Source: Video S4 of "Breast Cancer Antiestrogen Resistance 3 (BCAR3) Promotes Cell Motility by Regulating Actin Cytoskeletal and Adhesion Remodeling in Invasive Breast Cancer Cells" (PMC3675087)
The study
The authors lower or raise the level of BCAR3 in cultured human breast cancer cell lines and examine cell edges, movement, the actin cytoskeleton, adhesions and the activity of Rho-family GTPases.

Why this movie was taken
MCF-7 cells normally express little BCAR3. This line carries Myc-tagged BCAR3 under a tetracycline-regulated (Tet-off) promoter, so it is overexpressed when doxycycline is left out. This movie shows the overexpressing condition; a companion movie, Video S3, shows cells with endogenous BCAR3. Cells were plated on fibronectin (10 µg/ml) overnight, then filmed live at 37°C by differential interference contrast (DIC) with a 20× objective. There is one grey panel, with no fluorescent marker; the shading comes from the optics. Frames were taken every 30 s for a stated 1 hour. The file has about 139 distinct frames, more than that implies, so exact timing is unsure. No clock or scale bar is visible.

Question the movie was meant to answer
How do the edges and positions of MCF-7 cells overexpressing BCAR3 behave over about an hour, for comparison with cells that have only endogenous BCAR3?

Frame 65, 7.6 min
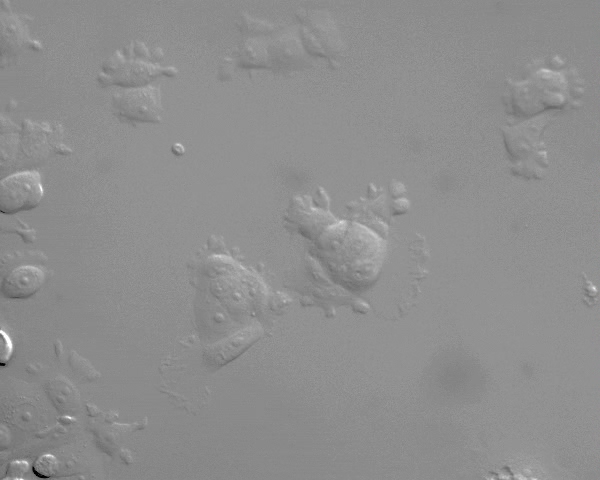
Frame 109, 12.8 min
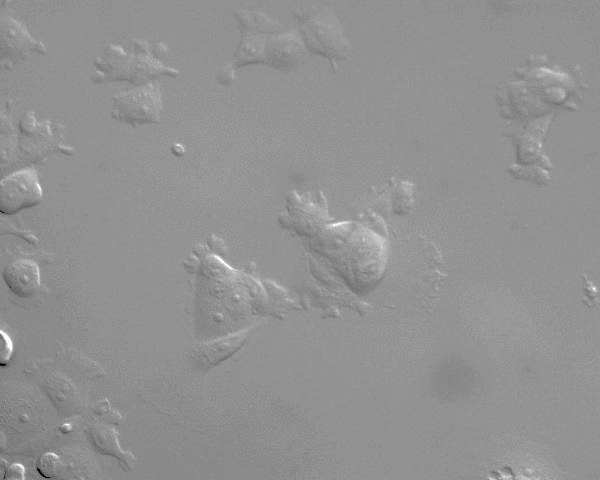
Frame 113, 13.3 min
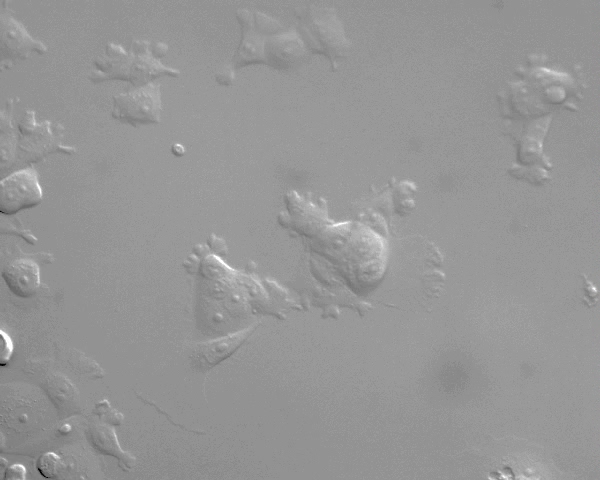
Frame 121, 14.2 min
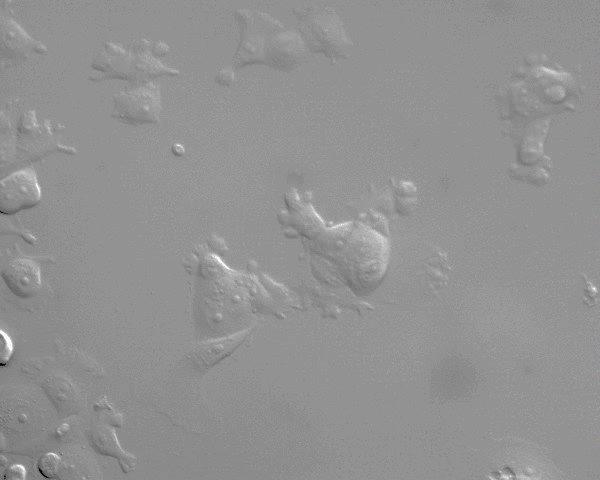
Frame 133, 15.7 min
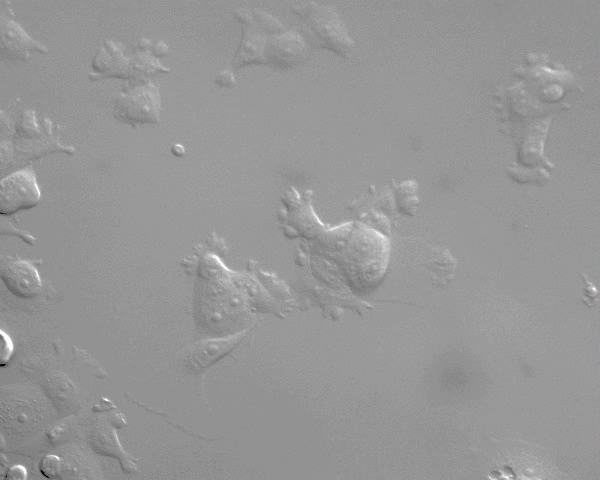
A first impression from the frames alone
Broad beaded rims condense twice into small ruffle patches that sit far from the cell body and then fade. Seen: from about 5 to 10 min the far rim is a wide beaded crescent. By 15 to 19 min it is a compact fan well away from the body, joined only by very thin lines, and it then collapses. From about 39 to 41 min a second beaded crescent forms below the group, becomes a patch by about 43 min, lies farther out and more compact at 46 to 50 min, and fades by about 52 min. Inference: the repeat suggests a characteristic failure sequence, in which the sides of a lamella withdraw while a central sector keeps assembling actin until its adhesions fail. The patch may be partly autonomous, limited by supply through a very thin sheet. The notes treat these as separate protrusions and do not name the shared sequence. Two episodes in one group and some focus shifts are the main weaknesses.

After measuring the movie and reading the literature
Wide cell edges sometimes shrink to distant ruffles
In one cell group a wide, thin cell edge clearly halved in width to a small ruffling fan while its front kept moving outward, a second edge did something similar but less clearly, and two other nearby edges ended differently, so this is one way a cell edge can end and not a rule.

The first reader's larger claim, a characteristic failure sequence, is not supported: of four broad beaded rims I followed in this movie, one condensed robustly, one only by eye, and two did not. The decisive tests, membrane, actin and adhesion markers with and without doxycycline, cannot be run on these files.

What is clearly seen is one event. Right of the large round cell, a beaded crescent shrinks to a fan. By hand its length falls from about 80 to 40 pixels; by automated span it halves at three thresholds, 64 to 32, 60 to 29 and 43 to 22 pixels, while its front moves outward. After about 24 min it breaks into knobbed stalks. Blank background gives no signal, and a static particle stays sharp.

The second event is weaker. Below the group a rim of about 62 pixels becomes a patch of about 35 by eye, and its front advances 28 pixels. But the automated span changes little before the final fade, and the polar arc agrees. Much of the apparent narrowing is a thin arm dropping away at one side. It may be a sector growing ahead of its rim, not the same process.

The ordinary explanation is that flanks of a thin lamella retract while one sector stays active, and the tongue is later withdrawn. The fan looks isolated because the sheet behind it is nearly invisible in DIC. This is inferred from a neighbour, where a nucleus later crossed similarly featureless ground behind a far rim. That neighbour's lamella began beaded, developed a long smooth front and became productive, consistent with the nuclear track in Fig S1. A later frill on the first cell withdrew as scattered knobs. These are the two counterexamples. Causes remain untested.

In the companion movie with endogenous BCAR3, none of three rims followed by eye became a distant fan, but contrast there is poor and one small patch on a stalk is present. This cannot show an effect of BCAR3.

The paper measures protrusive area from first and final frames and shows outlines and nuclear tracks; it does not describe narrowing. The nearest paper I opened, PMC8266394, shows that BCAR3 promotes ruffling and lamellipodium length, without front width over time in the passages read. What is left is a modest description from one clear rim: width can be lost before advance stops. I searched only openly licensed titles and abstracts. Rim width and front position should be counted for many lamellae in both conditions.

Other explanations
1) Focus or contrast hides the flanks: 0.07 for Episode 1, about 0.15 for Episode 2. Against: steady static particle, gradual change, visible concave edges. For: span depends on threshold.
2) Detached or autonomous fragment: 0.03. Against: edge lines visible in much of each episode, withdrawal in place, no independent travel.
3) Supply limitation through a thin sheet: 0.1 as a contributor, untested. Against: a neighbouring lamella just as featureless did not fail.
4) Group shape change or competition between protrusions: 0.25 as a contributor, untested. For: other protrusions extend meanwhile; competition between lamellipodia is established in a model.
5) Two unrelated episodes with no shared sequence: 0.5. For: Episode 1 is a rim that halves; Episode 2 is mainly one sector growing ahead of its rim with little measured narrowing.

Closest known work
Nearest, opened at keyword passages: PMC8266394. Cas and BCAR3 jointly control lamellipodial ruffling and length; BCAR3 overexpression raises the share of ruffling cells at a wound edge in MCF10A. Same protein and structure; it scores ruffling cells and lamellipodium length, and the passages read describe no change in front width over time. What is left as new is only the order 'front narrows while still advancing' in one clear rim.
PMC12752515 (opened at keyword passages): ruffle extension and retraction in MDA-MB-231, with Rap2 limiting RhoA-driven retraction; kymographs, not rim width.
PMC5436877 (opened at keyword passages): model of competing lamellipodia; two per cell, not sectors of one.
PMC3410878 (opened at keyword passages): protrusion efficiency; no match in those passages.
PMC3086868 and PMC3705140 (abstract openings only): adhesion and keratocyte shape; modes of growth cone collapse.
Ruffling as a sign of poorly adhering lamellipodia is recalled only; two searches did not retrieve it.

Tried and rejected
Gain-2 sheets were saturated. The first segmentation included cell body. A largest-component version fragmented, measured the wrong structure for the third lamella, and its particle crop was misplaced. The first polar map included body sectors; replaced by a check. The added threshold test supported Episode 1 but not a clear narrowing of Episode 2, so I withdrew 'both halve' and 'confirmed'. An automated span for the third lamella was set up but not run; its fate is read by eye. Focus artefact and detached fragment were rejected as main explanations.

